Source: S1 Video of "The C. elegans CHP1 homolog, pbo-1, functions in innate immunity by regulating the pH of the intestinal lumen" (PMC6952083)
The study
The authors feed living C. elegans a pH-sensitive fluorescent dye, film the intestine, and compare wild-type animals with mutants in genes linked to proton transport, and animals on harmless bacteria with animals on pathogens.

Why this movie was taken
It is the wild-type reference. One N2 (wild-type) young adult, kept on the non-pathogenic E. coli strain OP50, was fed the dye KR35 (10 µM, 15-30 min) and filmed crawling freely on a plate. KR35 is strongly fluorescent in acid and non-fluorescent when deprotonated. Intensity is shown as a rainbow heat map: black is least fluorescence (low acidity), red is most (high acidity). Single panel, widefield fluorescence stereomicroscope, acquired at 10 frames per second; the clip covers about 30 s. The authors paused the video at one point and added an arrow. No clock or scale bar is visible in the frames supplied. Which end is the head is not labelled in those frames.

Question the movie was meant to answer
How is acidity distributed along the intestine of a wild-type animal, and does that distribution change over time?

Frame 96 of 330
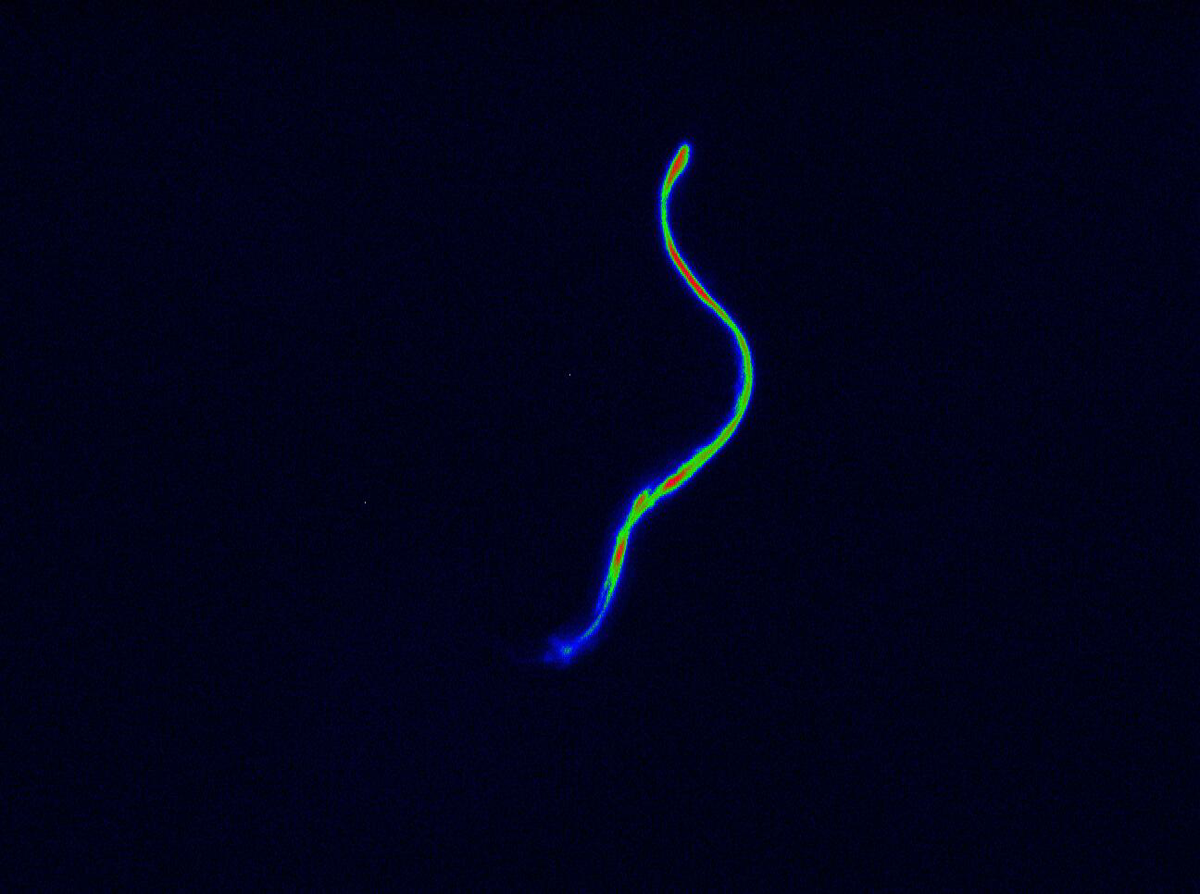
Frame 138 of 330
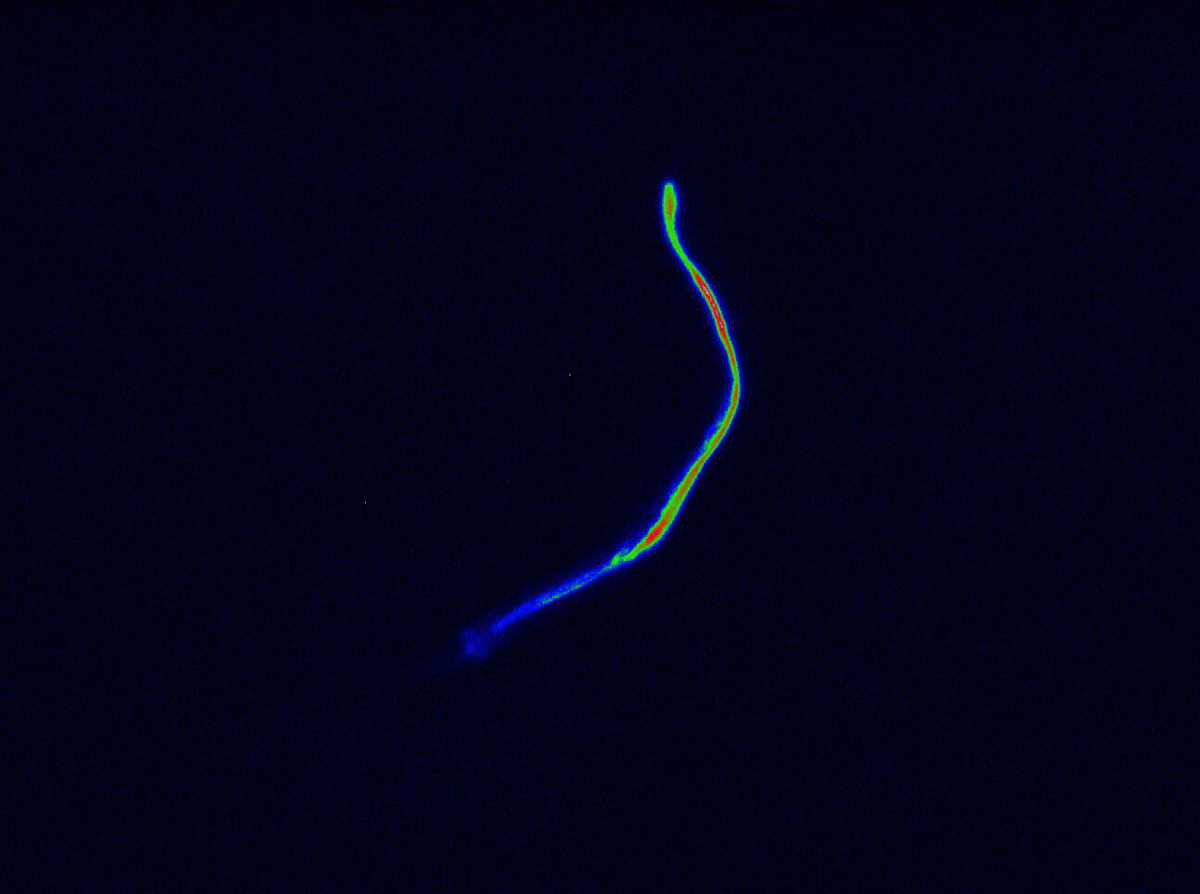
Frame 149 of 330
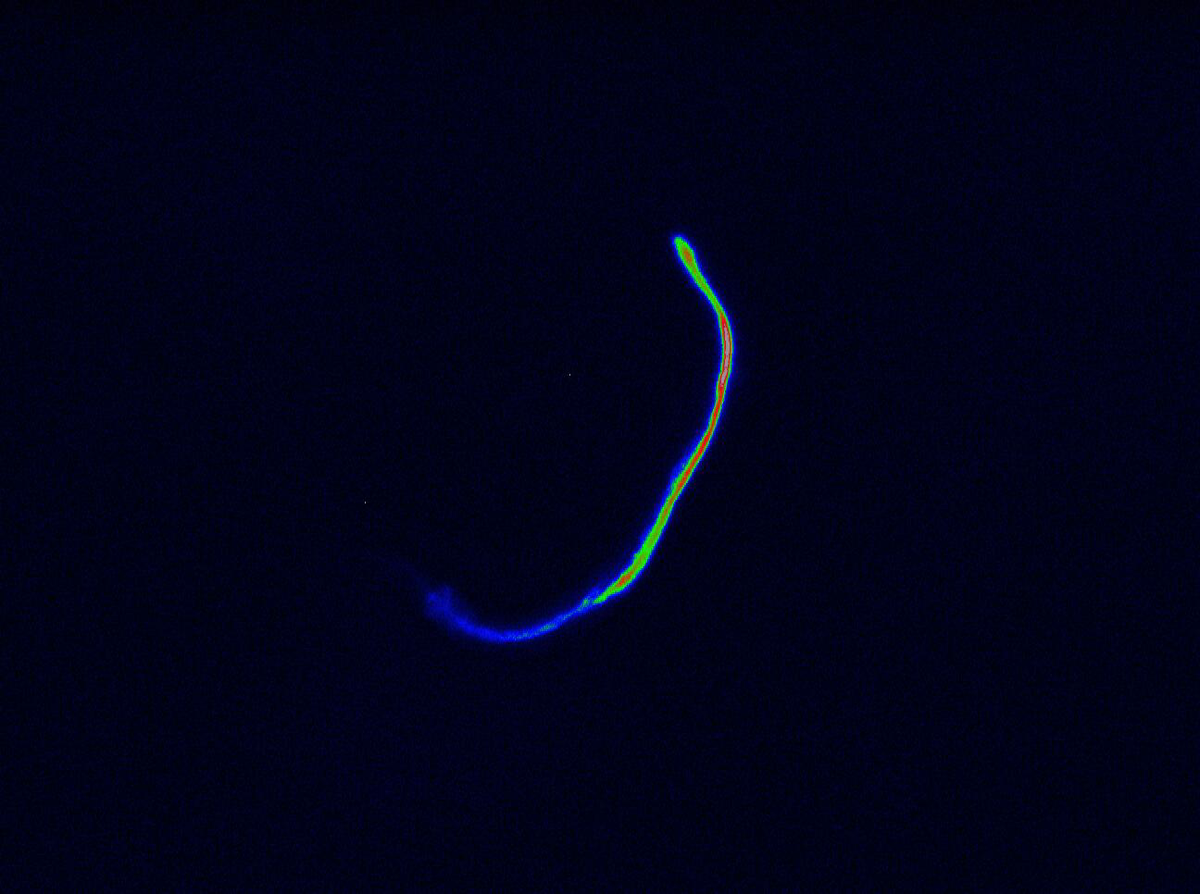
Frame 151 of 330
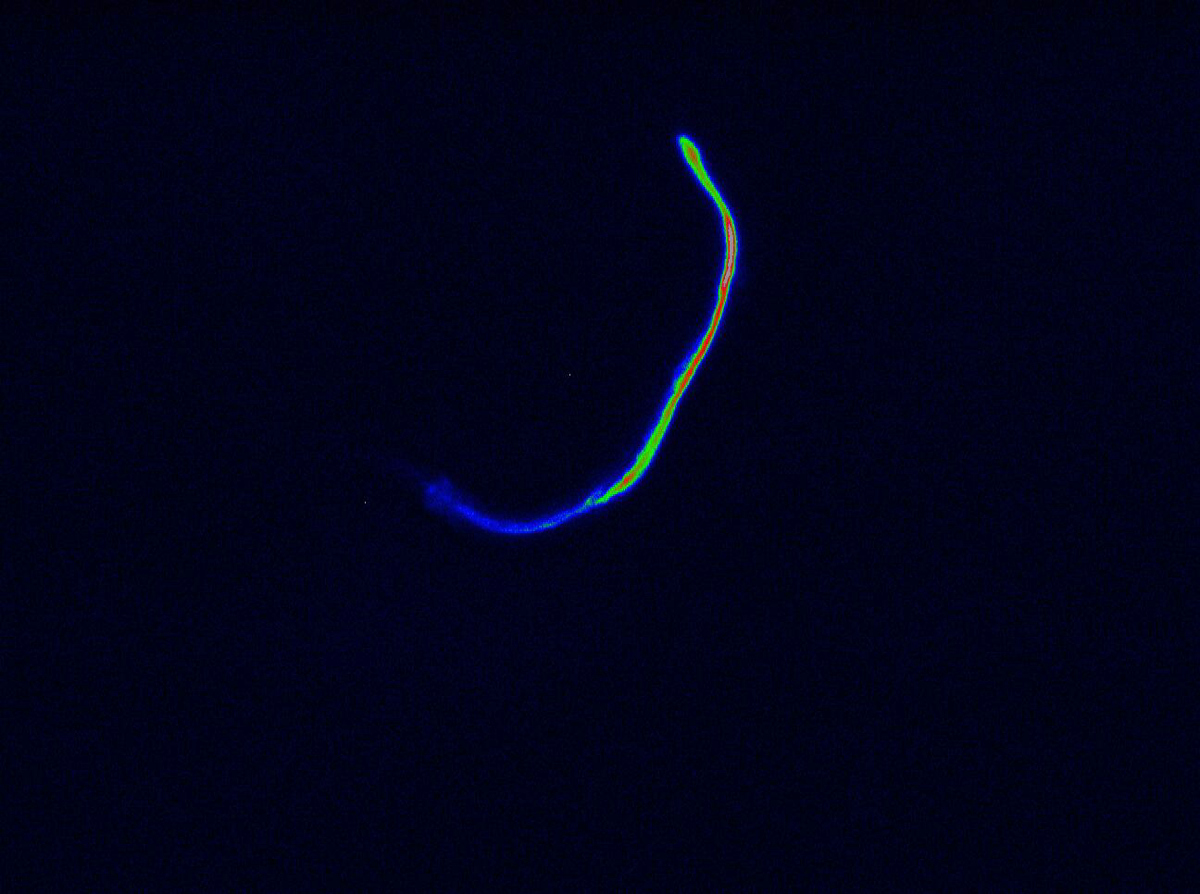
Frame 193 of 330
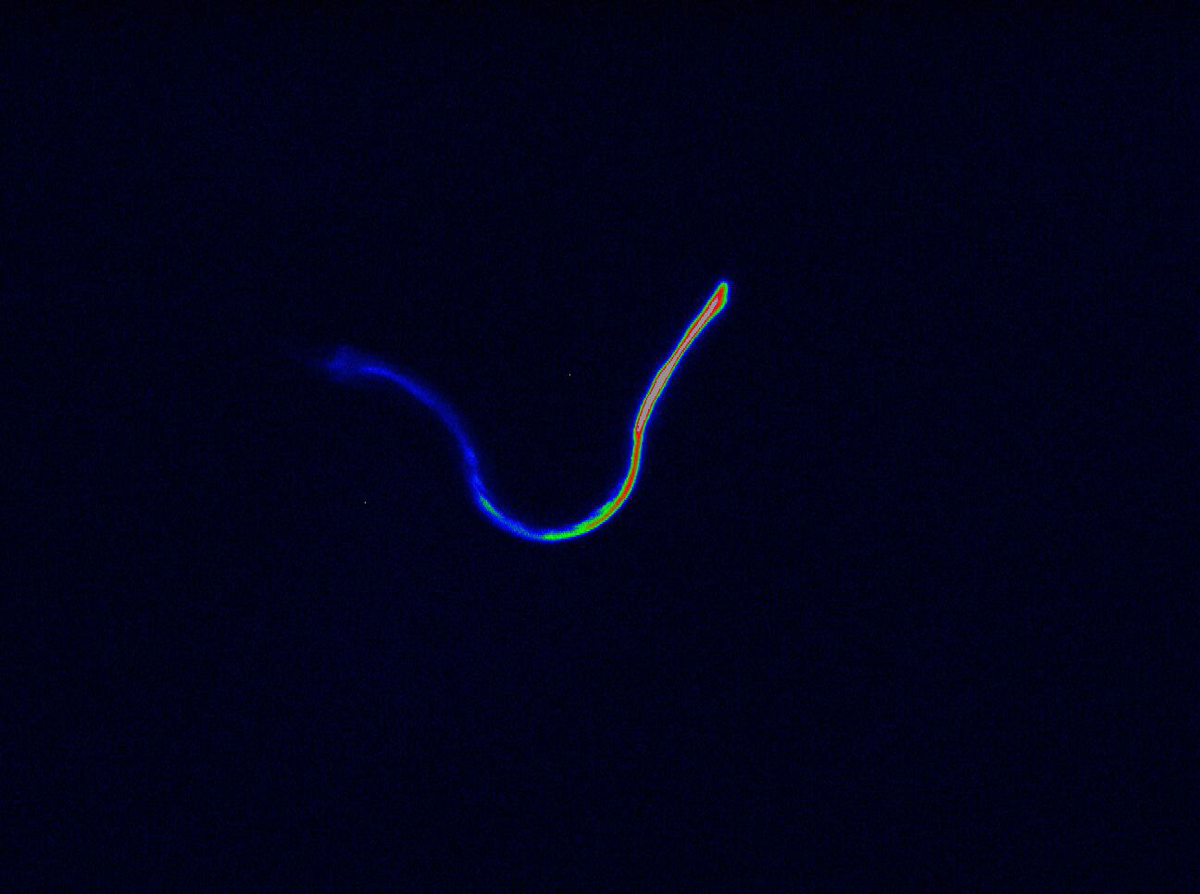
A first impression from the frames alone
Every clear reversal coincides with acid signal reaching the front of the gut. Seen: the three clear backward movements (about frames 75-86, 198-217 and 280-298) each came within a few tenths of a second of KR35 lighting the weak anterior segment or its patch. In the second event signal entered the front about 0.1 s before backing was detectable. The outcomes differed: a partial surge, a nearly complete transfer, and a brief relighting followed by a tailward packet. Known: defecation-cycle contractions move luminal contents, and anterior acid transitions are described once per cycle. Inference: either backward body waves squeeze fluid forward, or a shared signal or gut contraction triggers both backing and flow. If crawling itself moves acid fluid, transitions scored in freely moving animals would include locomotor events.

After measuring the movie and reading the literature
Worm's front gut sometimes fills when it reverses
In one filmed worm all three backward crawls came with acid-sensing dye brightening the front of the gut, but in a second wild-type worm the two testable backward crawls barely did so and the full filling happened while it paused, so the link is loose and mostly fits known defecation behaviour.

The rule fails beyond one animal, and its cause could not be tested. In S1 the front of the gut brightened strongly in 3 of 3 reversals; in S5, another wild type but on E. faecalis, in 0 of 2 testable ones. Away from defecation contractions the count is 1 of 3.

What is seen in S1 is real. Curvature along the gut, independent of stage moves, shows backward waves at frames 73-85, 198-214 and 273-298 and no other sustained episode. In the first, anterior signal rises from about 2400 to 9000 units while the posterior loses about 30%. In the second the posterior empties into the front, the authors' Maximum Anterior Transition. In the third a half-emptied front briefly refills, then a packet goes tailward. Backing coincides with or precedes the brightening, contrary to the first reader. Shifting the three onsets in time gives p = 0.01, descriptive only because they were picked after viewing. One smaller rise, frames 130-146, came without backing as the body straightened.

Against the link: in S5 reversals at 65-76 and 298-312 raised the front by only about 9% of that animal's transition, and the transition itself came while it paused. S6 shows a transition without evident backing, by eye. S2 was already bright, S3 did not reverse, S4 was not scorable.

The second event is ordinary: the gut shortens by about 11%, and Nagy et al. showed backing between the defecation contractions in about half of cycles, with a mild peak 8 s earlier. Suzuki et al. described the forward-then-tailward flow, and a legend mentions flow from body bending.

What is left is one event: 12.5 s before the transition, with no measured shortening, the front filled to about 65% of the transition's rise and then mostly drained as forward crawling resumed. Signal crossed about 120 px in one frame, faster than the bending wave, which suggests pressure-driven flow. That is inference; a pH dye does not prove flow, and an early gut contraction remains possible without calcium imaging.

The source paper reports the transition; its Figs 1, 4, S1 and S6 show stills and values at transitions only, and the passages read do not analyse crawling direction. Evoked mid-cycle reversals in OP50-fed animals, with gut calcium imaging and a pH-independent tracer, would decide it.

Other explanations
1. Shared intestinal calcium signal drives both backing and flow: published for reversals between the two contractions, so good for event 2 (0.6 for that coupling). For event 1, an early or aborted gut contraction: for, 65% of MAT rise; against, no shortening, signal after backing; 0.3.
2. Chance in event 1: for, n = 1 and 0 of 2 in S5; against, onset within 0.2-0.3 s and fluid returning as forward motion resumes; 0.15.
3. Artefact (focus, splice, saturation, freeze, tracking): against, opposite changes front and back, no splice or duplicate at onsets, visible by eye; under 0.05. Stage blurs (frames 2-10, 22-24, 53-54, 150-151) lie elsewhere.
4. Local acid secretion without flow: against, simultaneous posterior loss; 0.05.

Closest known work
PMC4657007 (opened), Nagy et al. 2015, nearest: backward locomotion peaks mildly 8 s before the posterior contraction and strongly between the two contractions, in about half of cycles, depending on intestinal calcium propagation. Same: event 2; event 1 and S5 65-76 are compatible with the mild early rise. Differs: no luminal pH or flow measured alongside in the passages read.
PMC9492717 (opened), Suzuki et al. 2022: defecation drives retrograde then anterograde luminal flow; Fig 1K legend says flow from body bending evens out gut contents. Same: forward then tailward transfer, posture-driven flow. Differs: a keyword search found no measurement of bending flow or reversals.
PMC6952083 (source, opened): the MAT.
PMC9374441 (passages opened): KR35 acid wave every 50 s.
PMC12507281 (abstract only): nicotine couples reversals tightly to defecation contractions.
Left as new: one mid-cycle reversal with about 65% anterior filling.

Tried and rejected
Signal before backing: not reproduced. 'Every reversal' as a rule: fails, 0 of 2 in S5. Reversal needed for a MAT: fails in S5 and, by eye, S6. Posterior contraction in event 1: no shortening found (coarse measure). Splice or freeze as cause: no. Packet carried at bending-wave speed: fill is faster. S4 not trackable; first run on dim movies failed and was redone with noise-scaled thresholds. Wave velocities in dim movies are coarse.

